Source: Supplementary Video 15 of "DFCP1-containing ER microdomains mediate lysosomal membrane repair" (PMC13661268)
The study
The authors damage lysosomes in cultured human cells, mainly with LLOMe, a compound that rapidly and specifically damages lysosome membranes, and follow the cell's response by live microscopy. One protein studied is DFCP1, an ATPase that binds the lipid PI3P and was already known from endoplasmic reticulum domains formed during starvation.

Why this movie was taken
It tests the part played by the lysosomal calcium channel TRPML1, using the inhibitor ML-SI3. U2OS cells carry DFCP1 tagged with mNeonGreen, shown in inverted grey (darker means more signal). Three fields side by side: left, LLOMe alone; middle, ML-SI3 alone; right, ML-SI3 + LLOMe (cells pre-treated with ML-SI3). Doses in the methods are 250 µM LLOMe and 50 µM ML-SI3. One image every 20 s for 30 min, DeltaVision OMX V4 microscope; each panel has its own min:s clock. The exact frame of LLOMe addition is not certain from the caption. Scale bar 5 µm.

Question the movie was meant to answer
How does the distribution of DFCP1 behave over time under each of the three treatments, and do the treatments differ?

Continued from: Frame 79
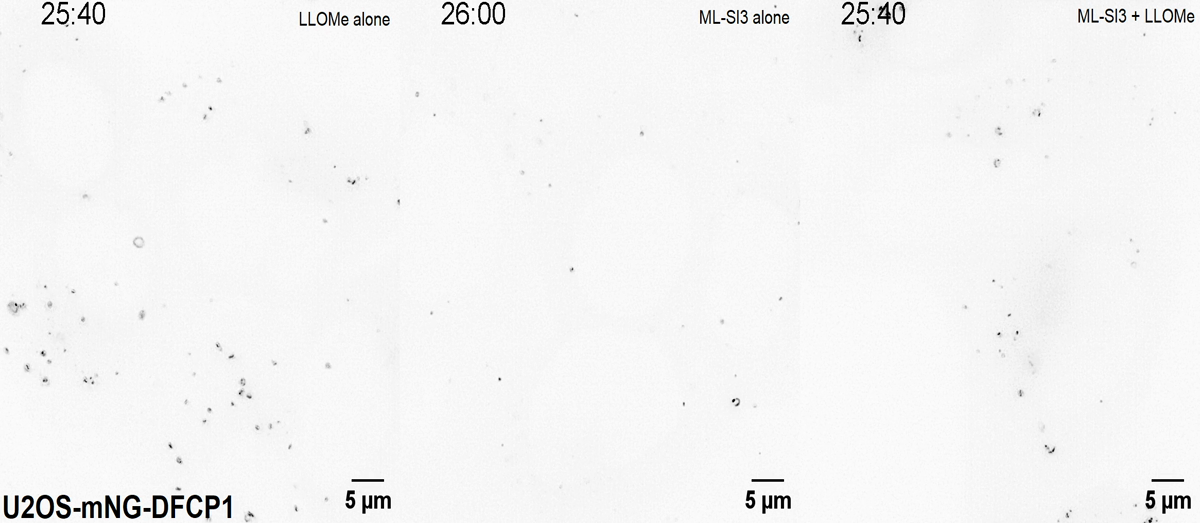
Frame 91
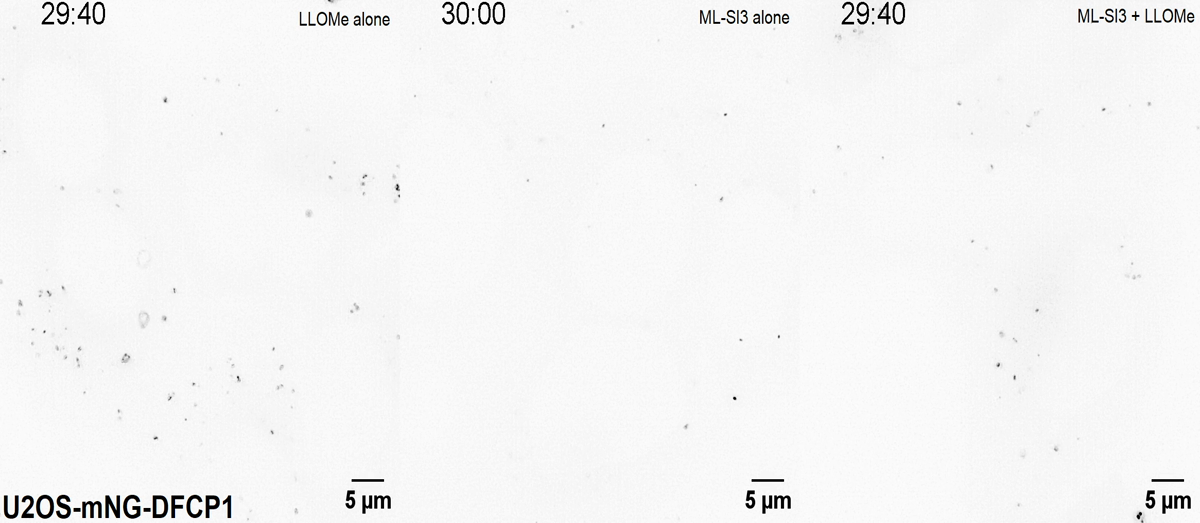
DFCP1 sites have stopped falling sharply in number with LLOMe alone, though each grows fainter; roughly three times as many remain as before LLOMe, so the cells have not returned to baseline. Nor does every ring close by constriction. The large ring over the nucleus widens into an oval about 2.5 µm long by 28:20 and loses signal from about 27:20, so DFCP1 is now leaving as well as being spread thinner. It is faint at 29:40 but still traceable at 30:00, without having narrowed to a dot. The ring below it, which opened from a compact body by 29:00, also dims, so a focus shift may contribute.

With ML-SI3 alone, the basal ring contracts to an intense dot by 26:40 that persists to the end, so contraction need not mean immediate release. A second small ring opens near it at about 27:40 and is a dot again by 28:40, so a short open-and-close cycle needs no LLOMe.

Pre-treated cells lose most of the upper cluster, while a few dots elsewhere persist. Overall, LLOMe triggers a surge of DFCP1 recruitment that peaks and partly declines, while TRPML1 inhibition makes it later and sparser. This supports a contribution from TRPML1, but one field per treatment cannot settle it or establish calcium as the signal.

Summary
LLOMe breaches lysosomes after cathepsin C converts it. DFCP1, which binds PI3P and associates with the ER, can then gather wherever PI3P is produced. Before LLOMe (00:00 to about 03:40), DFCP1 was mostly diffuse in all cells, with a perinuclear haze and some 15 to 25 compact dots per field. A few of these basal sites filled with DFCP1 over minutes; one with ML-SI3 alone grew into a large cluster and was gone by 07:20. With LLOMe alone, puncta began to increase from about 05:20, built up steadily from 07:40, and reached a plateau of about six times the pre-LLOMe number from about 11:40 to 15:00. Some opened into rings about 2 to 2.5 µm across and closed or faded within minutes. Numbers and signal then fell, most clearly after 15:40 and again after 23:00, but about three times the starting number of dots remained at 29:40. Pre-treated cells responded from about 09:00, peaked near 13:20 on about a third as many structures, then faded. ML-SI3 alone left only scattered, probably basal, sites. The diffuse signal paled at least as much with ML-SI3 alone, so paling reflects mainly bleaching and does not show that recruitment depleted the soluble pool. PI3P production and loss are a plausible driver but were not imaged here; in another recording of this study, the PI3P-kinase inhibitor SAR405 kept dots sparse after LLOMe.

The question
The movie answers this partly. The treatments clearly differ in these fields: LLOMe alone drives a surge of DFCP1 recruitment that peaks and partly declines, ML-SI3 alone does not, and ML-SI3 before LLOMe makes the surge later and sparser without abolishing it. The contrast in dot number is strongest from about 10:40 to 15:00 and narrows by 29:40, mainly because sites are lost with LLOMe alone. Baselines at 00:00 are similar. This supports a contribution from TRPML1 activity, and fits other work in which TRPML1 activation raises PI3P and DFCP1 puncta through a calcium-dependent kinase and VPS34 (PMC6904751). One field per treatment, focus shifts and bleaching limit the size of the claim, and neither lysosome damage, calcium nor PI3P is shown. The decline may also vary: another LLOMe field in this study keeps numerous dots beyond 44 minutes. ML-SI3 could also have reduced damage itself.

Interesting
First, DFCP1 rings end differently with LLOMe alone: one over a nucleus narrowed to a dot and thread by 16:20, while one near the cell edge broke into faint pieces by 20:00 and vanished without a bright dot. This could separate ATPase-driven constriction from loss of PI3P or DFCP1. Confidence is moderate for the shapes, low for the cause. Volumetric imaging with ATPase mutants, a PI3P probe and ER and lysosome markers would test it.

Second, the sites in pre-treated cells were few but about as bright as with LLOMe alone, and their rings still opened and closed, as one by the kidney-shaped nucleus did between about 15:00 and 21:00. TRPML1 may govern initiation more than later remodelling. Confidence is low to moderate; track site number and lifetime across many cells, with a damage marker such as galectin-3 and with TRPML1 knockout.

Third, neighbouring sites ran on separate clocks: of two that opened over one nucleus by 22:20 to 23:00, one was gone by 24:40 while the other kept growing and was still faintly outlined at 30:00. Several rings were also larger than the roughly 1 µm typical of starvation omegasomes (PMC9562894). The membrane being enclosed may set size and lifetime. Confidence is moderate for the timing, low for the cause; image DFCP1 with PI3P, lysosome and repair markers at single sites.

